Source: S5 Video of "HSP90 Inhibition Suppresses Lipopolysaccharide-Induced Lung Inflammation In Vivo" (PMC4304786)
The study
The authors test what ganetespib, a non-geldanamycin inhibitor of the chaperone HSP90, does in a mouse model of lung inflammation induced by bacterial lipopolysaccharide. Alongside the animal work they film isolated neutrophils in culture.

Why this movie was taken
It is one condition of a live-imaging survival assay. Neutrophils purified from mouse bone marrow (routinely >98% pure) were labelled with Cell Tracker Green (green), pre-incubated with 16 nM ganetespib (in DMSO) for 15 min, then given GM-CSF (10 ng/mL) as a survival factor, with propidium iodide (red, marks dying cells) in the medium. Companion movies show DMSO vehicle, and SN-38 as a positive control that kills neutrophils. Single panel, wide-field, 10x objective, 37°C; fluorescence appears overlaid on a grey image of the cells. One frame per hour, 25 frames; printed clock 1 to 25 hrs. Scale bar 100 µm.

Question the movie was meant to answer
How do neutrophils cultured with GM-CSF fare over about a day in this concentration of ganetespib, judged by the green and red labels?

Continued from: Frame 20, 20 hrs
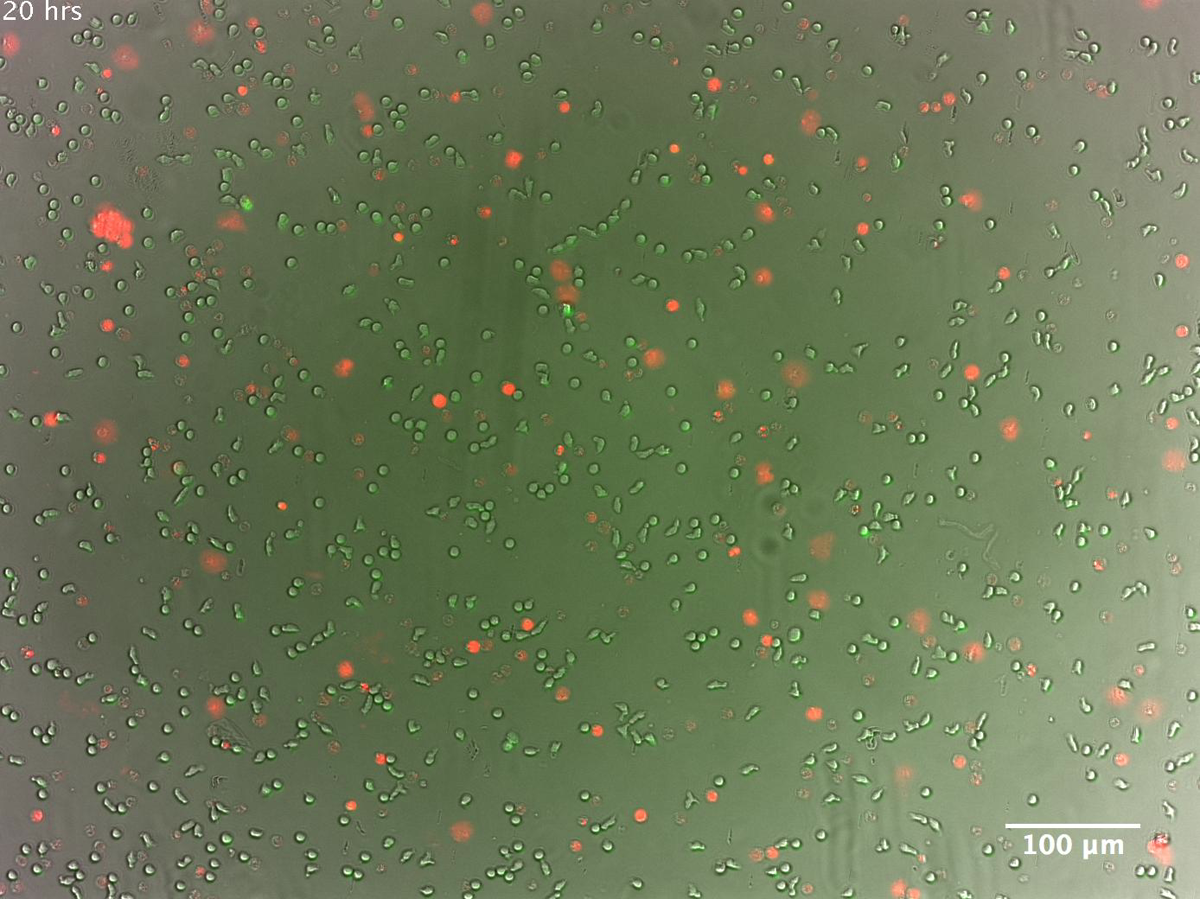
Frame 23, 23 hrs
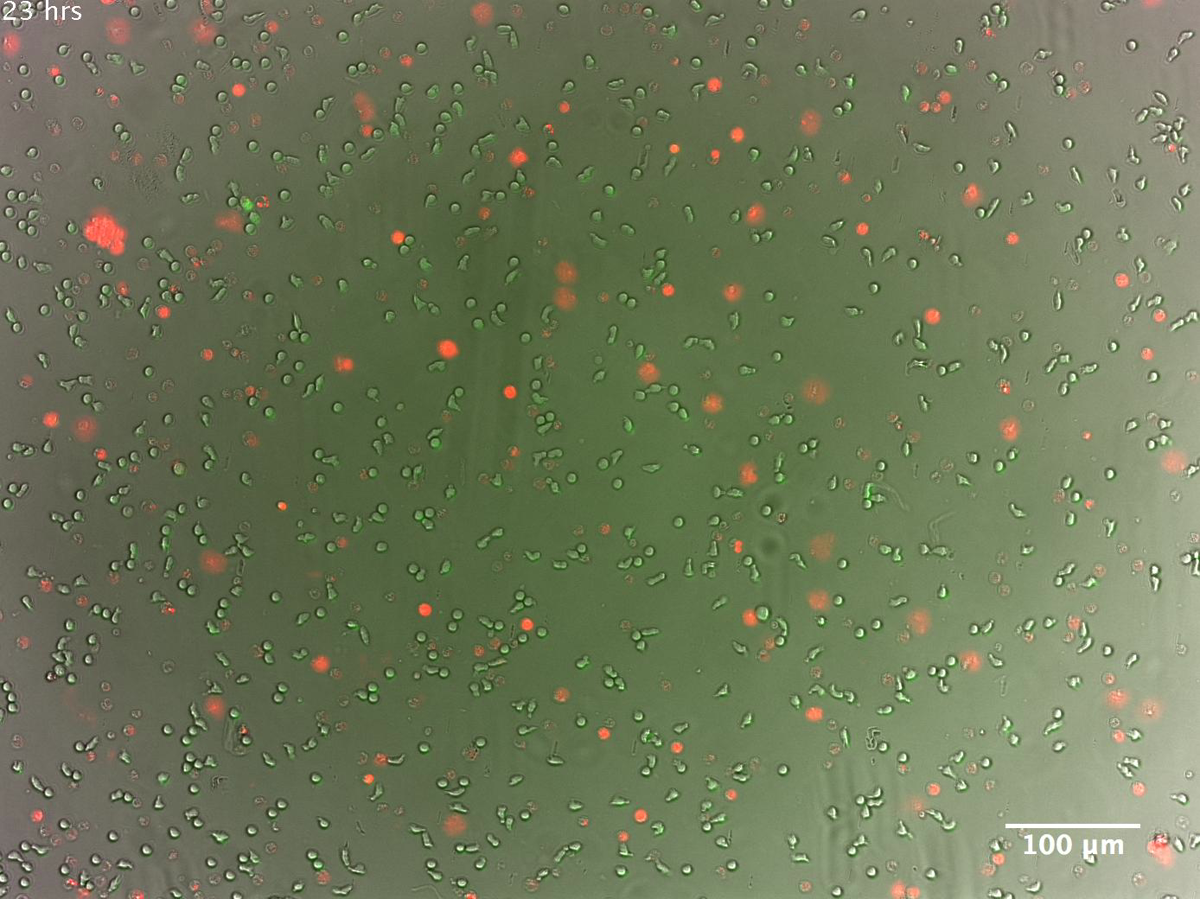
The surviving neutrophils are still active at 23 h, and slow, scattered death has not turned into late collapse. More cells around the old clump are elongated or tapered than at 20 h, while strongly propidium iodide-positive cells show no clear net rise and pale ghosts increase slightly.

Dead cells are also being moved about. The old clump shifts by about 18 µm in the hour to 21 h, pivots by 22 h, then swings back and ends displaced. In the left-central group, one compact corpse travels about 40 µm between 20 and 23 h, several cell diameters, while its equally compact neighbour stays put; both remain brightly stained. Diffuse corpses and a small bead near the clump also hold their places, so a uniform current is unlikely; crawling survivors probably nudge the loosely attached bodies, though local flow could do so too. Their lasting stain supports tightly retained chromatin.

Most cells still exclude propidium iodide. Survivors in the DMSO vehicle movie are similarly elongated at this hour, so the late polarisation does not depend on ganetespib.

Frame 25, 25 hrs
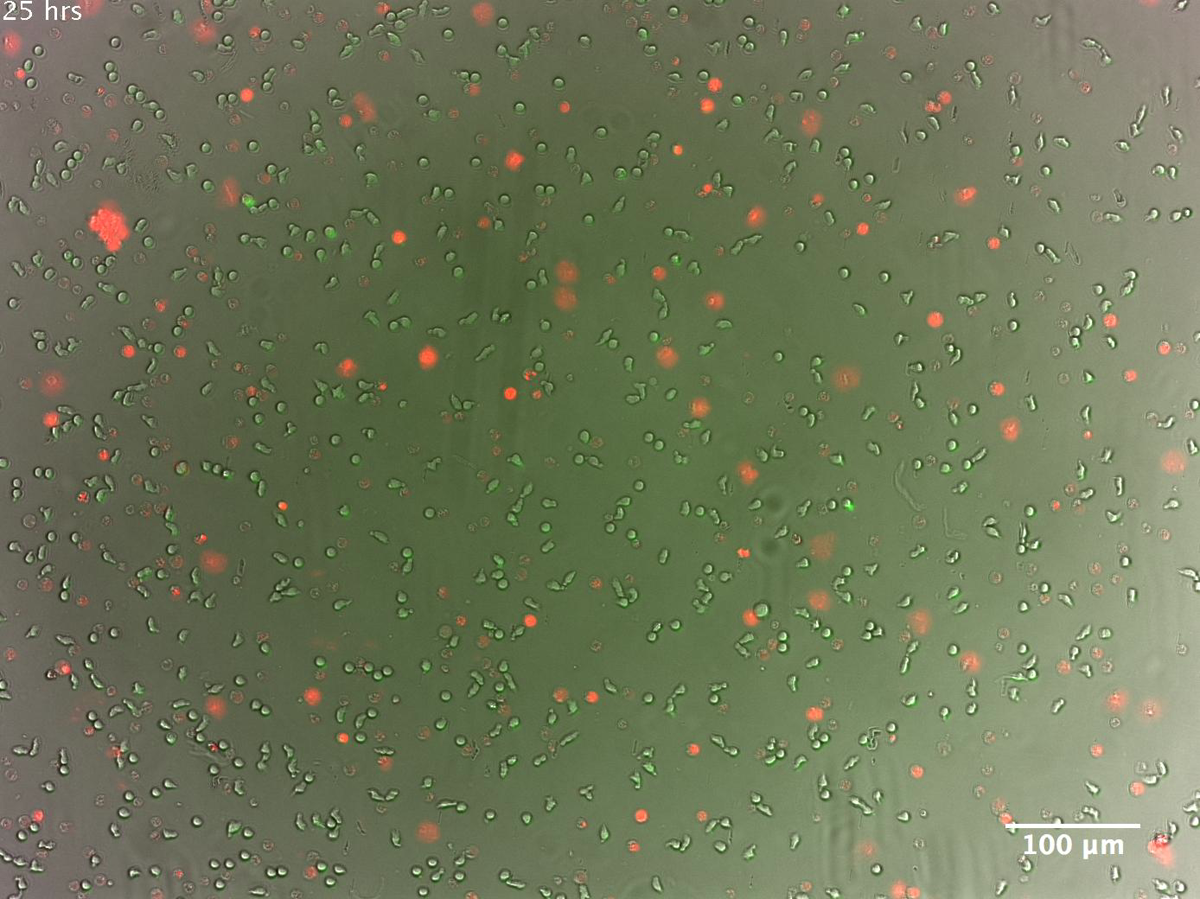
The neutrophil culture reaches 25 h with most of its cells alive. Hundreds still exclude propidium iodide, and many are elongated or tapered, so membrane integrity and cortical remodelling persist in ganetespib. Death continues singly: several small beaded corpses appear below and to the left of mid-field by 24 h, and one is no longer recognisable an hour later. Strongly stained cells do not increase, but with pale ghosts included the stained bodies have about doubled since 5 h, to some 230, roughly a quarter of the bodies in view.

Two compact corpses below the clump shift over successive hours while a small stained corpse farther down stays put. A large corpse to their right also moves, with an elongated neighbour beside it at 24 h, supporting nudging by survivors over uniform flow.

Over the day, 16 nM ganetespib caused no mass killing. In the DMSO vehicle field stained bodies level off near 130 to 140, so the drug may carry a modest survival cost, but this is one field each with different staining brightness. Survival signalling probably remained largely adequate, either because kinase clients were only partly depleted or because other pathways compensated. The movie does not show HSP90 inhibition directly, and propidium iodide misses early apoptosis.

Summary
Neutrophils are short-lived cells whose default fate is apoptosis. GM-CSF delays it, in other work through JAK2-STAT5 and PI3K-Akt (PMC7296727, PMC11633501), kinase pathways that HSP90 inhibition could weaken; ganetespib depletes JAK2 and phospho-Akt in cancer cells (PMC3077378). Propidium iodide reports membrane failure, so it marks late death only.

At 1 h hundreds of cells exclude the dye, many are polarised, and a small clump is already dead. Most cells round up by 2 h and are still round at 5 h, when stained cells and fragments have roughly doubled since 2 h, to about 110. Deaths then continue singly and at scattered sites. Some corpses are beaded, consistent with nuclei fragmented by apoptosis before rupture. From about 8 h strongly stained cells stay near 110, because corpses fade into pale ghosts about as fast as new ones appear; with ghosts included, stained bodies climb to about 230 by 25 h. Survivors polarise again beside the old clump by 14 h and across the field from about 17 to 20 h, probably crawling and nudging corpses. At 25 h most visible cells still exclude the dye.

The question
With GM-CSF and 16 nM ganetespib, most neutrophils keep their membranes intact for a day, with gradual loss and no mass killing. The 1 and 5 h frames show the early rise in propidium iodide-positive cells; those at 14, 20 and 25 h show hundreds of dye-excluding, often elongated survivors.

The companion movies frame this. SN-38, filmed in G-CSF rather than GM-CSF, leaves most cells stained by 14 h, so the assay detects killing. In DMSO vehicle with GM-CSF, stained bodies are similar at 5 h, once its dimmer staining is allowed for, but then rise only to about 140. Crisp dye-excluding cells fall by about a sixth from 5 to 25 h in ganetespib and a tenth in vehicle. This hints at a modest survival cost, far short of SN-38, but single fields with different focus and staining brightness cannot establish it.

The labels also limit the answer. Stained corpses fade, so the final count understates total death, and early apoptosis is invisible. Cell Tracker weakens in vehicle too and cannot score viability. HSP90 inhibition itself is not shown.

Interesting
1. Survivors go from polarised to round, then polarised again (1, 2, 20 and 25 h). Vehicle cells also polarise late, so that does not require the drug. Isolation stress may fade before GM-CSF, adhesion or products of dying cells reactivate them. The shape change is clear; the cause is a guess. Minute-interval tracking, with and without GM-CSF or dead-cell medium, would test it.

2. Corpses have different fates. The old clump stays bright for 24 h, some beaded corpses fade within hours, and a mid-field pair spreads from 7 to 12 µm between 5 and 8 h without losing total signal. Nuclease cutting before rupture could explain the fading, and chromatin unpacking the spreading. I am fairly sure of the difference, less so of single histories because corpses move between hourly frames. Frequent imaging with a caspase reporter, and with caspase or nuclease inhibitors, would help.

3. Survivors do not gather lastingly on the dead clump, though in damaged tissue neutrophils swarm through paracrine LTB4 (PMC7372224). Attractants may be absent, or diluted in open medium. I am fairly sure of the absence at hourly sampling. Laser-killing single cells, with and without added LTB4, in drug and vehicle would test it.

